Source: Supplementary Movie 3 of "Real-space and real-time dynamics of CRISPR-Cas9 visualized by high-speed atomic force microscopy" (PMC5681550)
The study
The authors use high-speed atomic force microscopy (HS-AFM) to film single, unlabelled molecules of the DNA-cutting enzyme Cas9 from Streptococcus pyogenes, alone, with guide RNA, and with target DNA. No cells are filmed.

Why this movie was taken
Purified wild-type Cas9, a 98-nt guide RNA and a 600-bp double-stranded DNA carrying one 20-nt target site with a TGG PAM were mixed before imaging, then adsorbed on APTES-treated mica. Mg2+ was left out to avoid DNA cleavage. Imaging was in buffer at room temperature. Colour shows height only, from dark (low) to bright (high); there is no fluorescent marker. The file holds movies of three representative molecules, apparently shown one after another, with different crops (106×71, 82×70 and 72×58 pixels). A clock in seconds is printed and probably restarts for each molecule. No scale bar is visible in the frames supplied. Any arrows were added by the authors.

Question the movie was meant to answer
How is Cas9–RNA placed on the DNA, and what do the shape and height of the different parts of the complex do over time?

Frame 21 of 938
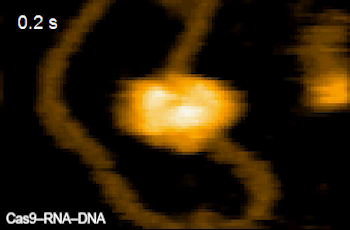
Cas9 is a two-lobed nuclease whose recognition lobe grips the guide RNA, while its nuclease lobe carries the HNH and RuvC cutting domains and the PAM-reading region. From other work, Cas9–RNA searches DNA for a PAM (here TGG), melts the helix beside it and pairs the guide with 20 nucleotides of one strand, forming an R-loop. HNH must then swing toward the target strand, and each nuclease domain cuts one strand with Mg2+. Mg2+ was left out here, so the complex should stay bound and uncut. The movie can therefore test where Cas9–RNA sits and whether any part moves while the rest stays fixed.

Cas9–RNA is already on DNA, so the search and binding came before filming. Duplex DNA, the low, even strand, enters one side of the much taller protein and leaves the other, then curves back around, so the complex sits within the DNA rather than at an end. Its path under the protein is hidden. That fits binding at the single target, but the frame cannot prove R-loop formation or read the sequence. Cas9 is compact, with several high areas around a shallow dip, probably domains packed together; one frame cannot say which is HNH. The partial tall object nearby is unidentified, perhaps another protein.

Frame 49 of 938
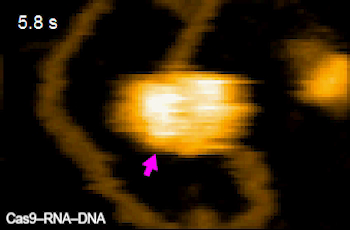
Cas9–RNA holds its place on the DNA while one part of it, its tallest, drops out of place, so a domain appears mobile within a stably bound complex. The authors place an arrow here from 3 s, and use such arrows for fluctuations of HNH. Both DNA arms still leave the protein at about the same places after 5.8 s, with no sliding, release or break, as expected without Mg2+.

The usual high areas around the dip persist to 2.6 s. At 3.0–3.4 s the protein is ragged and unusually tall, with the dip filled in. From 3.8 to 5.0 s the tallest area, in the middle, has sunk to about the level of the dip, leaving the two flanking areas as separate ridges; from 5.4 s the surface is tall and ragged again. A domain that has left its docked place and moves faster than one image would give both appearances.

During the loss the flanking areas and the DNA keep their heights, which argues against a general scanning fault. The ragged phases are weaker evidence, because the tip follows the steep side of a tall protein poorly. Height alone cannot name the domain, so HNH rests on the authors' assignment.

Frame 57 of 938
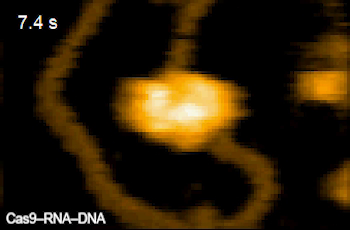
Cas9 has returned to its compact form without leaving the DNA, and the part that dropped out is back in its original place, so the episode was reversible and not unfolding or release. By 6.6 s its outline is smooth and the tallest area again sits in the middle beside the dip, and this persists at 7.4 s. The last step takes under half a second; the whole episode lasted a little over 3 s. Both DNA arms remain joined to the protein at about the same places.

HNH, if it is the mobile part, has probably docked back against the body. In FRET studies HNH moves among several positions, and without divalent cations it did not reach the cutting-ready one at all, although Cas9 stayed bound to its target (PMC5547770). The position it returns to here is therefore probably an inactive, waiting one. The arrow disappears with the recovery, as expected if it marks only HNH fluctuation. The DNA arms were also somewhat jagged at 5.8 s, so tip disturbance may explain part of the raggedness.

The neighbouring object is cut off partway through the 7.4 s scan, and another appears further along; it may have hopped, unlike DNA-held Cas9.

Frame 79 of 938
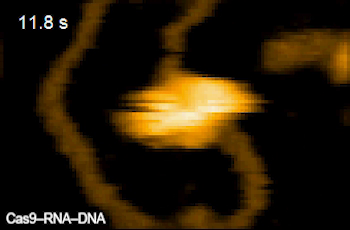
Cas9–RNA stays in its compact form until about 10.6 s, then becomes disturbed again while still bound to DNA. Its high areas around the dip change little over roughly 4 s from 6.6 s, so this is a lasting arrangement, probably with the domains packed together. Disturbance shows at 11 s along one edge of the protein, and by 11.8 s its surface is redrawn into slanting ridges.

This looks different from the loss of the tallest area seen at 3.8–5.0 s. At 11.4 s the tallest area is still there, and scan lines across the whole width are displaced; partway through the 11.8 s scan both edges jump the same way, as if the whole protein rocked or was nudged by the tip. The DNA arm that was broken up beside Cas9 at 11 s now bends more sharply, while the DNA further away is smooth, so the disturbance is mostly local. Both arms remain attached, with no sign of release or cutting.

No arrow marks this episode, so the authors evidently do not read it as HNH fluctuation, which agrees with rocking of the body. The neighbouring object keeps changing shape and is probably loosely held.

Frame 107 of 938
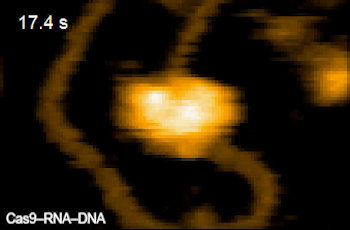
Cas9–RNA has recovered its compact form a second time, so the fold has a preferred arrangement to which it returns after each disturbance. By 13 s the high areas again surround the same off-centre dip, and they stay roughly in place to 17.4 s, when the dip is shallower. The sharp bend in one DNA arm relaxed along with the protein, and both arms still leave at about the same places. That fits a rocked or nudged complex settling back on a secure DNA grip, with no sign of cutting.

One lower margin of Cas9 stays streaky from 13.8 s while the rest is steady. A small flexible part, perhaps a domain edge or guide RNA, may be moving there, but tip contact could do the same.

The neighbour now looks less like something that hopped, as I suggested: its low part repeatedly changes position around a taller body, as if flexibly tethered. It could be Cas9 without DNA, though its identity is unproven.

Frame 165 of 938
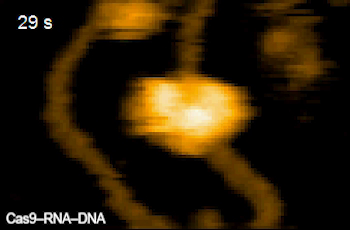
Cas9–RNA keeps its compact fold and its DNA grip for the whole 11.6 s, its longest quiet period so far. The same high areas surround the off-centre dip at every stage, apart from brief raggedness at 19.4 s, and the lower margin is still intermittently streaky, so any mobile part there is small. Both DNA arms flex beyond the protein but leave it at much the same places, which fits a bound complex on loosely adsorbed DNA, with no sign of sliding or cutting.

The main change is in the neighbour. Its tall body shifts around its low part until 25 s; at 27 s a tall streak lies beside the nearer DNA arm, and by 29 s a tall object touches the far stretch of DNA while only low material remains behind. The tall body probably detached and hopped, which weakens my tether idea, though a separate molecule could have arrived. Contact alone does not show DNA binding.

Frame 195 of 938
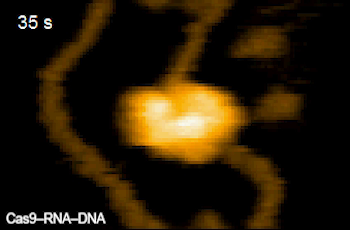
Cas9–RNA keeps its compact fold and DNA grip for another 6 s while the flexible DNA around it rearranges, so bending of the arms does not visibly disturb the complex. The high areas keep their places around the off-centre dip, apart from partial blurring together at 33 s. The lower margin is smoother at 35 s, so whatever made it streaky is quiet for now.

One DNA arm swings from straight to slanted by 29.8 s, and the other bows more sharply from 32.2 s, yet both still enter the protein at much the same places. This is probably thermal motion of weakly adsorbed DNA pivoting about a fixed attachment, with no sliding or cutting.

The tall object has left the far DNA stretch by 29.8 s, so its contact was brief and probably nonspecific. The remaining low material keeps shifting; at 34.2, 34.6 and 35 s it lies in two places, one of them beside Cas9. Two pieces in three images favour separate fragments over one body caught hopping mid-scan, though repeated hopping remains possible. Neither visibly affects the bound complex.

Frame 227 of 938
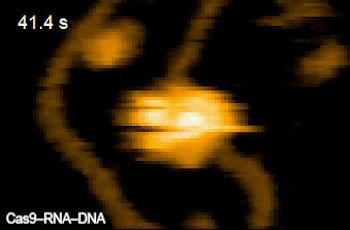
Cas9–RNA keeps its compact form and DNA grip to about 41 s, then is disturbed for a moment while still bound. The high areas hold their places around the dip, with only passing raggedness at one end at 36.2 s. At 41.4 s a few scan lines through the protein are displaced, one strongly: height is lost at one edge and gained at the opposite edge. A brief rocking or tip nudge of the whole body explains that better than HNH swinging alone. The peaks between those lines remain in place, and both arms still leave at much the same places, with no sign of cutting.

A body lower than bound Cas9 enters from 35.8 s and by 38.2 s rests against the far DNA stretch, staying at least 3 s. This contact outlasts the earlier one, but it may be simple adsorption beside the DNA; its lower height gives no support for a second target-bound complex. The low material keeps hopping separately, so the two are not joined now.

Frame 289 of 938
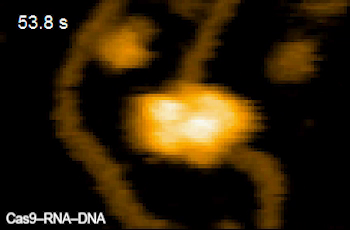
Cas9–RNA recovers from the disturbance at 41.4 s within half a second and keeps its DNA grip for another 12 s, the third return to the same compact fold. By 41.8 s the displaced lines are gone and the high areas again surround the off-centre dip, so that jolt lasted no more than one or two scans. The lower margin is streaky again around 45.8–47.4 s, then quieter by 53.8 s, so any mobile part there is intermittent, though tip contact remains possible. One DNA arm bends and straightens around 47.4–49.8 s without moving its attachment, and no cut appears. Protein and far DNA shift together at the end, which is drift, not sliding.

The lower body beside the far DNA has now stayed for over 15 s. That favours real attachment there over a passing collision, but it may be held by the mica or by nonspecific DNA contact.

The other low material breaks into patches, smears, and appears as a rounded body at 53.8 s, which fits a loosely held body hopping during scans; low material nearby means separate fragments cannot be excluded.

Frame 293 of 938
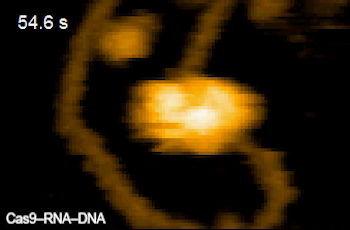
Cas9–RNA keeps its DNA grip and its compact core over these 0.8 s, while one part near the streaky lower margin becomes unsettled. The main high areas still surround the dip, but by 54.6 s a few scan lines through the lower flank have lost height and the margin beneath is uneven. Unlike at 41.4 s, the opposite edge does not jump with them, so a small part flickering in place fits better than the whole protein rocking. It could be a domain edge or guide RNA, but tip contact remains possible, and so short an episode does not show an HNH transition.

One DNA arm bends more sharply beyond the protein without detaching, probably just thermal flexing.

The rounded body is gone from its place by 54.2 s, leaving faint streaks, and a low body cut off mid-scan lies nearby at 54.6 s. That supports hopping of a loosely held molecule, whereas the body beside the far DNA stays put.

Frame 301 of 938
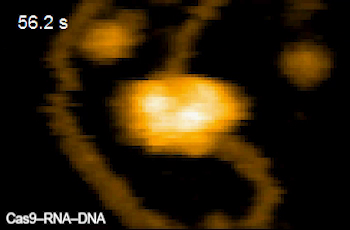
Cas9–RNA regains its steady form within about 1.6 s, so the unsettled flank was a brief, local fluctuation within a stable complex. At 55.4 s only a faint low line remains in that flank, and by 56.2 s it is filled in and the margin beneath is more even. The high areas still surround the off-centre dip. This quick recovery without rocking supports a small part flickering or a momentary tip disturbance, with no lasting HNH rearrangement.

Both DNA arms remain attached; one bends near the protein by 56.2 s while the other curves more smoothly, probably thermal flexing. The far DNA is interrupted along one scan line at 55.4 s, but is continuous, though jagged, at 56.2 s, so it was not cut. Protein, far DNA and the body beside it shift together, which is drift.

The hopping material has settled as a rounded body away from Cas9 by 55.4 s and is still there at 56.2 s, consistent with brief adsorption to mica.

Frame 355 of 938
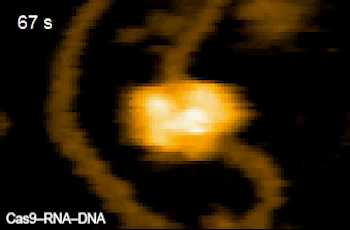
Cas9–RNA keeps its compact fold and DNA grip for another 11 s, outlasting a loosely held body that leaves the neighbouring stretch of DNA. The dip is partly blurred at 59.8 s but clear again by 61.8 s, with the high areas in their usual places, so no lasting domain rearrangement appears. A small low projection shows at the lower margin from 61.8 to 65 s and is a fainter fringe by 67 s. It could be the flexible part suspected earlier, perhaps a domain edge or guide RNA.

The body beside the far DNA stays there to 60.2 s. At 60.6 s its place is empty and a similar body touches the other side of the same strand about 25 nm away; it moves off the strand by 61.4 s and is gone by 65 s. The two never appear together, so one body probably hopped across, though a second molecule is possible. Its stay of over 20 s was therefore reversible, probably nonspecific attachment. The far DNA kinks, then straightens by 67 s; its thin interruptions close, so it was not cut.

The other hopping body smears and shifts, still poorly anchored.

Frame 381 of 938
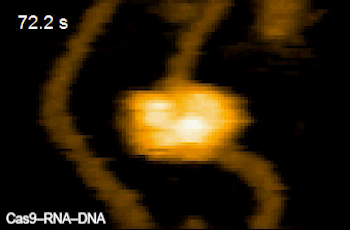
Cas9–RNA enters a second arrow-marked mobile state lasting between 1.2 and 2 s and then returns to its compact fold without letting go of the DNA. The high areas still surround the dip at 69.8 s; from 70.2 to 71.4 s tall streaks fill the dip and most of the surface is high, and by 71.8 s the dip and the tallest middle area are back in their original places.

This repeats the tall, ragged phases that came before and after the loss of the middle area in the first few seconds, but here no image shows that area sunk. HNH may be fluctuating faster than the scan without staying away long enough to leave a gap. The arrow comes and goes with this episode, as it did with the first, and the rocking at 11.8 and 41.4 s was left unmarked, so the authors separate HNH fluctuation from jolts of the whole body.

At 71.4 s one edge reaches out on some scan lines and falls back on others. It is the same scan side that was ragged before, so that edge says more about how the tip leaves a tall, soft protein than about which domain moves. The filled dip is the better sign, though tip contact could contribute.

Both DNA arms remain attached at unchanged height and the surrounding DNA stays mostly smooth, so any movement is within the bound complex, with no cutting.

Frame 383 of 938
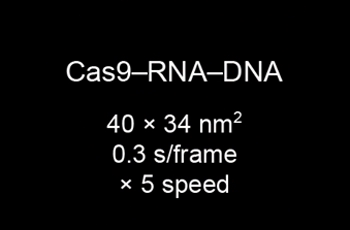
The record of the first complex ends at 72.2 s with Cas9–RNA still compact and joined to both DNA arms, and the title card opens a second recording, so nothing here is release or cutting. Over that first record the protein repeatedly became mobile or disturbed and returned to the same fold on an apparently fixed DNA grip. This fits a stable target-bound complex held uncut without Mg2+, but it remains one molecule.

The next recording, presumably a different complex, tests whether that behaviour is general. If the tallest area again drops out and returns to its place while the rest of the protein holds, a mobile domain such as HNH becomes more likely. Raggedness on the same scan side would not help, because the tip could draw any tall protein that way. At 0.3 s per image, faster domain motion would still appear only as ragged scan lines. The 40 × 34 nm field can hold only part of a 600-bp DNA, roughly 200 nm long, so it should show domain behaviour better than target position.

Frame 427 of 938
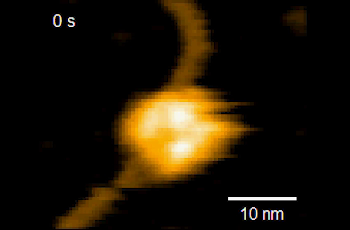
A second complex shows the same basic organisation as the first: one compact Cas9–RNA sits within the DNA, with an arm leaving from each of two roughly opposite sides. The protein is about 17 × 13 nm, a fair size for a single Cas9 (about 10 nm in crystal structures) broadened by the tip. It hides enough DNA to cover a 20-nucleotide R-loop, roughly 7 nm, though pairing itself is not visible. Three high areas again surround a dip, so this arrangement probably belongs to the fold and was not peculiar to one molecule.

One flank, away from both DNA exits, is already ragged, reaching several nanometres outward on some scan lines while the opposite flank is smooth. It lies on the same scan side as the ragged edge of the first complex, and the authors' film of Cas9–RNA without DNA is ragged on that side too. A tip that follows the steep side of a tall protein poorly therefore explains much of it, although a flexible part of the complex could add to it. The displaced scan line in one DNA arm is more likely thermal flexing or tip contact than a cut.

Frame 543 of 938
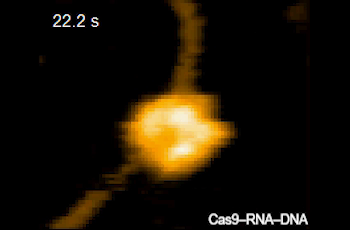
One part of Cas9 rearranges within this second complex while the rest stays in register, the best sign so far of a domain moving on a fixed DNA-bound body. The same three-peak pattern holds to about 10.5 s with the flank ragged. At 11.1 and 11.4 s the tallest peak, nearer one DNA exit, has lost part of its height and a small central dip is ringed by lower ridges, yet the peak nearer the other exit stays high. The tall peak is back in its place at 11.7 s, so the excursion lasted between about 0.3 and 1.2 s.

Loss of one peak alone argues against whole-body rocking. The authors' arrow appears for just these images and marks this side; HNH probably left its docked place and returned, as in the first complex, where the tallest area was also the one lost. Height cannot identify it.

From 11.7 s the whole protein outline is about a fifth smaller and the DNA arm narrower, so the tip probably became sharper just then. That, more than the protein, may explain why the ragged flank becomes a single point through 22.2 s. The loss itself came before this change, but tip contact could contribute. Both DNA arms stay attached; gaps in one arm are scan-line jumps, closed at 11.1 s, and give no evidence of cutting.

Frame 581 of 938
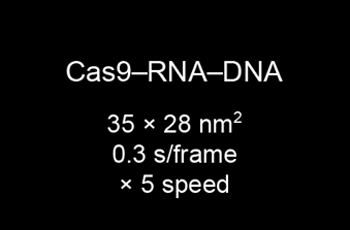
The second complex stays in its compact fold on the DNA to the last image at 29.1 s, so the loss of the tallest peak at 11.1–11.4 s was its only such excursion. From 22.2 s the same three high areas surround the dip with modest variations in height, which fits HNH staying docked.

The flank fluctuates more: its single point splits into several spikes at 23.4 s, is smoother by 25.5 s and narrows to a thin streak at 28.2 s. The point recurs between the same two peaks, which suggests a small flexible part of the complex, perhaps a domain edge or guide RNA, though poor tip tracking of that steep side remains possible.

Both DNA arms keep their attachments, and the broken-looking arm is continuous at 25.5 s, so it was not cut. The title card now opens a third recording, presumably another complex; loss and return of the tallest peak there would strengthen the case for domain motion.

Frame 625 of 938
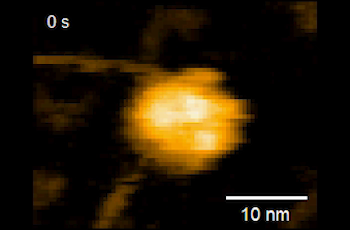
A third complex shows the same basic build: one Cas9–RNA, about 16 × 13 nm with tip broadening, sits on duplex DNA, with an arm emerging near each of two opposite margins. Three high areas surround a shallow lower region, two of them joined by a ridge. Finding this in all three molecules supports the view that the pattern belongs to the folded protein.

Here both arms head off toward the same side, so the DNA must turn strongly under or beside Cas9. Cas9 can itself pinch DNA into a V when it tests a PAM (PMC9189902), but this complex may be past that stage, and flexing and adsorption to mica probably add to the turn. Faint, low curved material near one exit could be another DNA stretch or surface debris, so the path is not fully certain.

The flank facing away from the arms has a short ragged projection, recalling the second complex and on the same scan side. It may be a flexible part, but poor tip tracking remains possible. This first image is the baseline for loss of the tallest peak; it shows no motion yet.

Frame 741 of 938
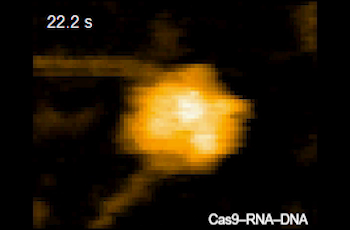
The tallest of the three high areas drops out twice in this complex while Cas9–RNA stays on the DNA, and each time returns to its original place, so what the second molecule did was not unique. The usual pattern holds to 6.3 s. From 6.9 to 9.9 s the middle peak is low, at times down to the level of the dip, while the other two stay high; by 10.2 s it is back. The first absence therefore lasted between 3 and about 4 s. A second, at 13.8 s, is over by 14.1 s, so this part can leave and redock in well under a second.

The authors' arrow, which marks HNH fluctuation, is present for both and absent between them. HNH leaving its docked place and redocking is the best explanation, and the part lost is again the tallest, as in the first two complexes. A very tall streak one scan line thick beside the missing peak at 7.5 s may be the domain caught for milliseconds, or only a tip jump. The flank and one DNA arm are jagged then too, so tip disturbance may contribute, but it cannot easily explain one peak staying low over several images.

At 18.3 s a comb-like flank and a streak at the lower margin appear with the middle peak intact, so raggedness alone does not mean that domain has moved. The flank's point recurs at 14.4 and 22.2 s, like the second complex's. Both arms keep their exits, so the sharp DNA turn is lasting, with no sign of cutting.

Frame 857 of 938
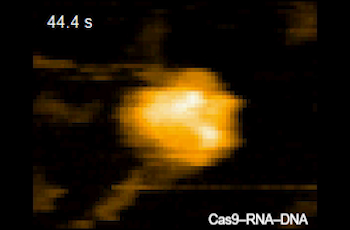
Cas9–RNA keeps its fold and DNA grip for another 22 s, with the middle peak in place throughout, so HNH, if that is the part that dropped out earlier, appears to stay docked. No arrow is shown here. Height now varies mainly at the end peak on the flank side, away from the arms. That peak is streaked at 26.1 s beside a small pit, drops at 31.8 s and is on average lower from then on, yet it is still distinct at 36.6 and 44.4 s.

This differs from the earlier losses: the end peak never clears away for several images while everything else holds. When it drops, the other peaks fall slightly and the protein outline shrinks by about a tenth, so a changed tip or a slight settling of the complex probably explains part of it. A docked domain flickering locally is still possible, since this peak falls most. The flank is spiky at 26.1 and 40.5 s, so tip contact could contribute.

Both arms keep their exits as they bend. A gap in one near Cas9 at 33.3 s closes by 36.6 s, so it was not a cut. The other arm is broken into scan-line pieces at 44.4 s, probably DNA moving during the scan.

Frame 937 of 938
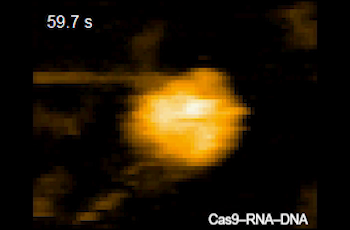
Cas9–RNA ends the recording still folded and on its DNA, after the tallest peak drops out and returns once more. The middle peak is in place to 57.9 s, low at 58.2 and 58.5 s, when the authors' arrow reappears, and back by 59.1 s. This absence lasted under about 1.2 s, shorter than the one at 6.9–9.9 s and close to the second complex's. The end peak remains visible, so one part moved and the body did not; HNH leaving and redocking fits, though the flank is comb-like at 58.5 s and tip contact may contribute.

The end peak varies more modestly from scan to scan, which fits a docked part flickering or tip noise. The flank's point comes and goes too, and is thin and long at 49.8 s with the end peak high, so the two do not simply vary together.

The DNA arm nearer the end peak is mostly continuous at 52.2–58.5 s but broken and faint beside Cas9 at 59.7 s. Earlier gaps closed, and without Mg2+ this is probably DNA moving mid-scan, though no later image confirms it.

Across three molecules, Cas9–RNA held one DNA position while its tallest part repeatedly left and returned. The movie alone cannot name the moving domain or prove R-loop pairing.

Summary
Cas9 is a two-lobed nuclease that uses guide RNA to pair with one DNA strand; its HNH and RuvC domains cut when Mg2+ is present. Here, without Mg2+, binding had happened before filming.

In all three complexes Cas9–RNA keeps one compact fold, three high areas around a dip, on a fixed DNA attachment while the arms flex. The main event is that its tallest area drops out and returns to its original place while the rest of the body holds. In the first complex (0–72.2 s) it is gone at 3.8–5.0 s within a mobile episode from 3.0 to 6.2 s; a second episode, at 70.2–71.4 s, shows only a tall, streaked surface. In the second (to 29.1 s) it is low at 11.1–11.4 s. In the third (to 59.7 s) it is low at 6.9–9.9, 13.8 and 58.2–58.5 s. The authors mark exactly these episodes as HNH fluctuation. Jolts of the first complex at 11.4–11.8 and 41.4 s displace scan lines across the whole body, are unmarked, and are probably rocking or tip nudges.

I saw no sliding, release or convincing cut, although one arm of the third complex ended broken-looking. In the authors' film with Mg2+, a cut arm comes away from Cas9; that does not happen here.

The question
One compact Cas9–RNA sits within the DNA, with an arm leaving each of two roughly opposite sides, and keeps that placement in all three molecules (frames 21–381, 427–579, 625–937). Cas9 is much taller than the duplex. Its three-peak surface is usually stable; the tallest part leaves for under a second to about 4 s and redocks (frames 35–51, 371–377, 485–487, 661–677, 697, 929–931).

At 3.8–5.0 s the neighbouring peaks and the DNA keep their heights, so a domain moving on a fixed body is the best explanation, and HNH is the authors' assignment. Other work supports it: without divalent cations Cas9 stays on its target but HNH does not reach its cutting position (PMC5547770), and cryo-EM finds HNH disordered in some partly paired complexes (PMC9433323). Height alone cannot name the domain, and tip contact may contribute: the scanned tip can disturb protein contacts (PMC7496922), and ragged edges lie mostly on one scan side. Binding at the target is inferred: sequence, R-loop pairing and distance to the DNA ends are not visible.

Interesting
First, the second and third complexes share a flank point that comes and goes. It could be exposed guide RNA or a flexible domain edge. Confidence is low: it lies on the scan side that is also ragged in Cas9–RNA without DNA, and in the second complex it changes form at 11.7 s, when the whole outline shrinks as if the tip had sharpened. Shortening the guide, deleting HNH, and changing scan direction and force would test this.

Second, the third complex's arms head toward the same side, a stronger turn than in the second. Cas9 can bend DNA sharply when it tests a PAM (PMC9189902), and the surface may add to it. The turn is fairly certain, its cause is not. Bend angles from many complexes, compared with DNA alone and with cryo-EM in solution, would separate these.

Third, a lower body stayed beside the first complex's far DNA for over 20 s, then between 60.2 and 60.6 s apparently hopped about 25 nm to the strand's other side, and was gone by 65 s. It could be Cas9 sampling non-target DNA or simply protein on mica. I am moderately sure of the contact, but not of the identity. Labelled Cas9, DNA without PAMs and a DNA-free surface would test it.

